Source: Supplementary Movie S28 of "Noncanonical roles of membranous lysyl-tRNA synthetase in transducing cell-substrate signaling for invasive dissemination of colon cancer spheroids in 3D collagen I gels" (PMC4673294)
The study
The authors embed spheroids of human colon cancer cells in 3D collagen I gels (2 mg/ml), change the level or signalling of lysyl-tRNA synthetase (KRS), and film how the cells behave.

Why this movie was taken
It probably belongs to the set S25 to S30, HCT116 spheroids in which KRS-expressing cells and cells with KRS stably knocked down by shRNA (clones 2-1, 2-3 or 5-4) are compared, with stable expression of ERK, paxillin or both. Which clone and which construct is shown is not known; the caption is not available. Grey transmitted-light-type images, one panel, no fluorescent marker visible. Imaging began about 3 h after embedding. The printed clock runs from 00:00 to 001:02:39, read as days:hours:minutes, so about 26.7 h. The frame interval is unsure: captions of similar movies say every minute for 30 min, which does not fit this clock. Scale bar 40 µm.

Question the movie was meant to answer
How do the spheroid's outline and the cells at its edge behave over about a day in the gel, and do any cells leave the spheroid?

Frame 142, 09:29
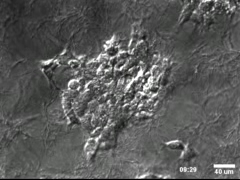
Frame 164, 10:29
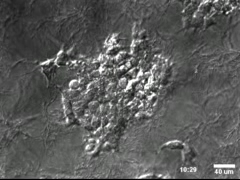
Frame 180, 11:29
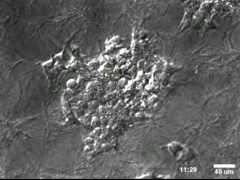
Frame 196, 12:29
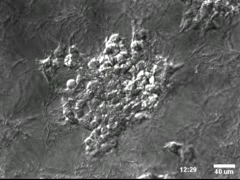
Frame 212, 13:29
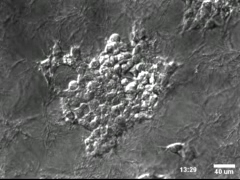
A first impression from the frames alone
Cells lose cohesion inside the spheroid while its edge stays linked. Seen: at 08:29 the upper interior is a compact granular mass. By 09:29 it holds distinct bright, rounded bodies with a narrow dark cleft between them. Later it shows seams, smooth pockets and sharp-edged spheres, some apparently in the same place for many hours (one near the top from about 16:29, another below it from about 19:59). Pockets partly refill by 21:59 but the spheres remain at the end, and no edge cell is confirmed to leave. Loosening therefore starts earlier than the notes' 14:59 to 19:59, just after fast spreading ends. Inference: weaker cell-cell contact is not enough for dissemination, because loosened cells without collagen contact have nothing to pull on. Dying cells, basal-apical extrusion or cells lying on top of a flattened layer are alternatives.

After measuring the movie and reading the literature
Round-looking cells inside a spread, stalled tumour ball
In three of six filmed balls of colon cancer cells, all of lines made to spread again, interior cells late on look rounded with dark seams between them, but in the movie in question movement fades at the edge and in lone cells too, and nothing shows that the cells have let go of each other.

The needed tests cannot be run here: no junction stain, depth stack, viability label or traction data exist for this rescued line. My own image measures gave no lasting increase in separation, and the sphere detector failed. What follows rests on viewing, two tracked spheres and image change over time.

The movie is S27: KRS-knockdown clone 5-4 with ERK1 added back, the 'shKRS5-4 ERK' row of Fig. 5E, scored disseminating in 23 of 26 cases. It is a poor specimen for arguing that weak contacts fail to produce dissemination.

Seen: the upper interior is fine-grained around 07:00-08:30, and smooth, seam-bounded bodies appear over the next two to four images, taken 30 minutes apart. Two spheres about 14 µm wide then stay in place for about 12 and 14 hours. Round bodies and dark pockets were already present at 2-6 hours, so 09:29 is not a clean beginning.

The interior-versus-edge contrast is not borne out for movement. Image change falls in all four cell regions: 12- and 16-fold in the interior, 23-fold at the left edge and 9-fold in lone cells, ending close to the collagen floor. Area doubles by hour six and then stays flat.

The appearance recurs by eye in two of five other movies, S26 and S30, so in three of four spreading rescued spheroids. S29 is the exception; mock S25 lacks it; parental S1 could not be scored. In S30 the edge still moves while the centre rounds, against a purely culture-wide stall.

The figures cut both ways. Clone 5-4 has almost no E-cadherin, and its stained 24-hour slice has dark gaps, which favours weak interior adhesion. But a non-spreading 5-4 spheroid in Fig. 5C has gaps from 0:00, and KRS-expressing parental cells also show round interior bodies late. So the look is specific neither to spreading nor to KRS loss, and weak adhesion, if it contributes, may be there from the start.

Best reading, inferred: a flattened, slowing mass whose piled cells round up, some perhaps dying. Loss of cohesion at 08:29-09:29, and lack of collagen contact as the reason for no escape, are untested.

The nearest paper I opened, PMC4791242, has round slow cores and active edges in collagen spheroids; the source paper prints the general inference. What remains is a small new case in three spheroids.

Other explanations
Probabilities overlap.
Weak interior adhesion, present from the start (about 30%, raised after opening Fig. 1). For: 5-4 cells have almost no E-cadherin in 2D and 3D blots; E-cadherin is nearly absent in the 24 h 5-4 spheroid slice, which has dark unlabelled gaps between nuclei; gaps from 0:00 in Fig. 5C shKRS5-4 Ad-HA. Against: those spheroids are not rescued; gaps from the start are not a loss at 08:29-09:29; KRS-expressing parental Ad-HA also shows bright round interior bodies late.
Dying cells or debris (about 30%). For: fixed spheres, movement fading in lone cells. Against: no blebbing resolved at about 1.9 µm/px; caspase 3 not visibly cleaved, though in 2D and without rescue.
Focus, gain or compression alone (about 15%). For: one plane, mean brightness 80 to 103, failed measures. Against: collagen texture ratio steady at 0.64-0.72; spheres persist.
Extrusion or lumen (about 10%). For: smooth pockets. Against: no polarity or depth data.
Mitotic rounding (under 5%). Against: 12-14 h in place.

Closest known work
Nearest: PMC4791242 (opened): fibrosarcoma spheroids in collagen have round, slow core cells and elongated, fast edge cells, depending on beta1 integrin and myosin II/ROCK; core cells judged not dead. Left as new: only that rescued HCT116 knockdown spheroids can look this way (3 of 4 filmed), here with the edge slowing too.
PMC4673294 (opened, source): same cells and assay; loss of junction molecules not enough for dissemination. Differs: non-rescued, nothing on interior rounding.
PMC8564056 (opened): rounded, low-motility jammed core, fluid periphery. Differs: MCF-10A, packed cells without seams.
PMC6707221 (opened): E-cadherin-deficient mammary clusters do not disseminate; collagen I does not support their survival. Differs: in vivo, motile clusters.
PMC5304230 (opened): acid pH loosens melanoma spheroids while lowering migration. Differs: detached cells counted outside.
PMC10165398 (search abstract only): partial loss of substrate adhesion makes interphase cells round.

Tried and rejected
Matched filter for spheres: failed positive control, counts not used. Automatic mask: broke down in S26, S29 and S30 as background rose; only main and S25 areas kept. Texture ratio and dark-pixel fraction: no lasting rise. Backward tracks into the first hours: discarded as template drift. S25's late image change: not used because its background change rose too. My earlier claim that the appearance needs spreading: withdrawn after a check. My earlier statement that the left edge fell 'about as much' as the interior: corrected to 23-fold against 12- to 16-fold.

